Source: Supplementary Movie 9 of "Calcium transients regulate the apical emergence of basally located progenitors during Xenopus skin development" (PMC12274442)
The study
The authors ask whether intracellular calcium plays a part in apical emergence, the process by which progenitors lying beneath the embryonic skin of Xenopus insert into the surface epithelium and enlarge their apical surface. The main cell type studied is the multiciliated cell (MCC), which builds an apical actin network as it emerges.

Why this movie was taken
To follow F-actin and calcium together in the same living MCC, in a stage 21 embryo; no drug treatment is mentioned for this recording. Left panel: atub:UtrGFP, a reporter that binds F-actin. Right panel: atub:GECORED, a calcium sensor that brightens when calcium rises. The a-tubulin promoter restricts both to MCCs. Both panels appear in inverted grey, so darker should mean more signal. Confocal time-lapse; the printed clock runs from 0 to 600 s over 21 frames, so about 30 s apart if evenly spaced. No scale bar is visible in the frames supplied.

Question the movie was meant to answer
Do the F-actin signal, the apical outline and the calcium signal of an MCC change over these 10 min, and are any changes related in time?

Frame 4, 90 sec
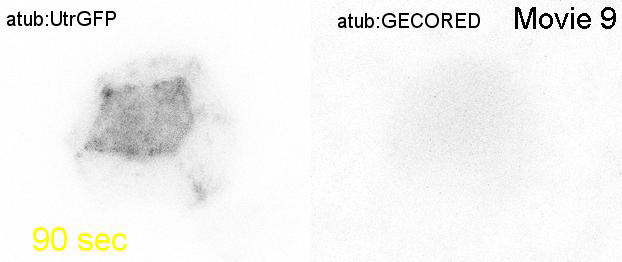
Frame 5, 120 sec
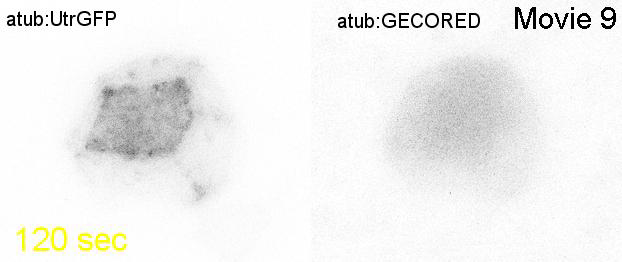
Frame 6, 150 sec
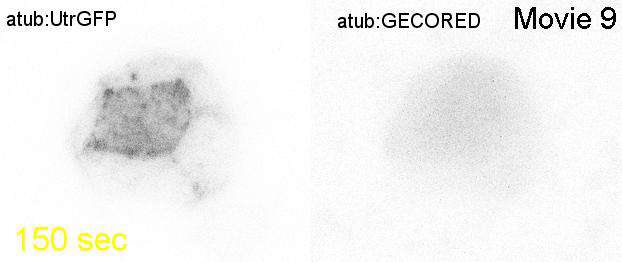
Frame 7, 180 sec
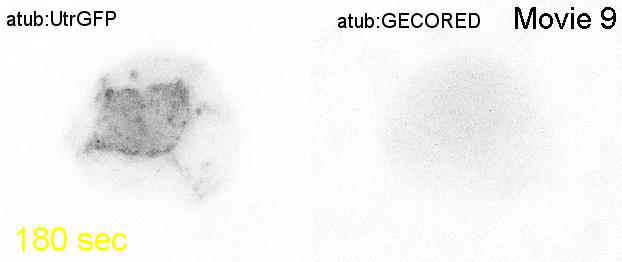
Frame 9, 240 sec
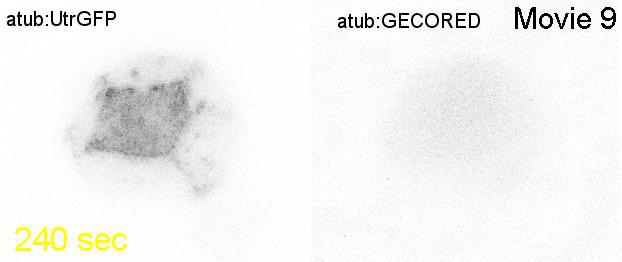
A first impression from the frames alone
A single spontaneous calcium transient is followed within about a minute by apical contraction and denser medial actin. Seen: GECO-RED rises across the cell body between 90 and 120 s, is mostly gone by 180 s, and does not recur. The apical outline hardly changes at 120 s, is smaller with denser medial UtrGFP by 180 s, and starts to relax by 240 s. No drug treatment is mentioned. Inference: an endogenous calcium pulse in an emerging MCC may trigger a short actomyosin contraction even though the cell's overall task is to widen its apex. Established: calcium can activate myosin II and affect actin assembly. The density gain roughly matches the area loss, so compaction is as likely as new assembly. This is one event in one cell, sampled every 30 s, with a smaller drift in the same direction beforehand.

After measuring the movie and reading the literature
Calcium pulse, then brief skin-cell contraction
In one frog ciliated skin cell the outer surface shrank about 5% and its actin grew denser in the minute after a calcium pulse, but it had shrunk almost as much just before, and calcium-triggered contraction of these cells is already published and plotted for one cell in the source paper.

First, what is missing: no movie tests cause. Sampling is every 30 s, there is one event in one cell, and the sharpest repeat test came out against the stated timing.

An emerging multiciliated cell has to widen its apex, so a calcium pulse followed by shrinkage would be a step backwards. The pulse is real: GECO-RED doubles between 90 and 120 s, decays over two minutes and does not recur. The apex also shrinks, but less tidily than the first reader described. Threshold-free registration, which recovers an artificial 5% shrink, gives a 4.7% area loss before calcium rises, a pause at 120 s, a further 5.3% loss by 180 s, about 4% recovery by 330 s, and another loss without calcium. The window after the pulse is the largest fall of 19, but the runner-up lies just before the pulse. Medial UtrGFP rises from 75 to 81 after the pulse, having risen from 71 to 75 before it. Summed apical actin rises only 3%, so the gain is mostly compaction.

In Movie 2, none of four well-resolved transients in two cells is followed by contraction within 60 s. Three of four show a fall at 60-120 s (shift-test P = 0.009), but that is the best of four windows tried, and segmentation agrees in only two. A dim third cell is inconclusive. Under thapsigargin the median apex shrinks and condenses, but only after more than ten minutes.

The best explanation, about 55%, is calcium-stimulated contraction on top of ongoing area fluctuation; coincidence is the main rival, about 30%. What carries the causal link is another paper. PMC11942550 induced calcium bursts in Xenopus multiciliated cells at the same stage and measured -19.3 ± 10.0% apical area, against +1.2 ± 3.5% without a burst, with re-expansion and a weaker response under blebbistatin.

The source paper plots the event too. Fig. 6C shows a GECO-RED spike, a UtrGFP rise of about a quarter and an area dip to about 0.84 that recovers and then exceeds the start. Two of six area plots in Supplementary Fig. 1 dip after a transient. The text, the movie caption and the reply to referees give actin enrichment then expansion, and pass over the dip.

One small question stays open: shrinkage began before calcium here, so mechanics might help trigger the pulse. Area was falling beforehand in only one of four Movie 2 events, which speaks against it. The finding is a real but modest change, already plotted in the source and already explained, with controls, in an earlier paper.

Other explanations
1. Coincidence with spontaneous area fluctuation, about 30%. For: 4.7% lost before calcium, about 3.5% lost later without it; 0 of 4 Movie 2 transients followed by contraction within 60 s; 60 s falls as deep as this one make up 9-11% of all windows in those two cells. Against: largest window in Movie 9, density peaks with it, and the same order in Fig. 6C.
2. Contraction or stretch comes first and helps set off calcium, about 7%. For: area loss precedes calcium by up to 60-90 s in this 1 event. Against: at the 4 Movie 2 events area was on average rising in the minute before (mean 1.032; only 1 of 4 fell, 0.980); induced calcium is sufficient to contract.
3. New actin assembly without contraction, about 3%. Against: area falls on registration and summed actin rises only 3%.
4. Focus or registration artefact, about 5%. For: registered afterwards, single view. Against: summed UtrGFP does not fall while the outline and texture shrink together.

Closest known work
PMC11942550 (opened in passages), 'Spontaneous Calcium Bursts Organize the Apical Actin Cytoskeleton of Multiciliated Cells', March 2025. Same: Xenopus MCCs at stage 21-22, spontaneous calcium bursts recorded with an actin reporter, burst followed by apical contraction, actin remodelling and re-expansion. Differs: contraction was quantified with optogenetically induced bursts, because spontaneous ones were hard to catch; larger (-19.3%) and with blebbistatin and no-burst controls.
PMC12274442 (source, opened): Fig. 6C and Supplementary Fig. 1 plot the dip.
Left as new: at most a -5.3% example after 1 spontaneous pulse, with area loss already under way before it.
PMC12516192 (title and abstract only): transient contraction of Xenopus epithelia triggered by extracellular ATP.
From memory only, not found by search: Christodoulou and Skourides 2015 and Suzuki et al. 2017, calcium flashes and apical constriction in the Xenopus neural plate.

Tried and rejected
Half-maximum segmentation as the main area measure (side spurs); replaced by affine registration with an injected-shrink control. Whole-body silhouette: slow drift with a small dip at 150 s (18972 against 19365 px at 120 s), does not settle it. Segmentation event averages in Movie 2: null SD about 4.5-6%, and the well-resolved events that passed detection showed area up and density down. Registration in Movie 2: no contraction within 60 s; I had first read this as no contraction at all, and the shift test shows a possible later fall at 60-120 s, which I now report but do not rely on (four windows tried, four events, three of them from one cell and two of those 90 s apart). Movie 10: late condensation only, no brief pulses.

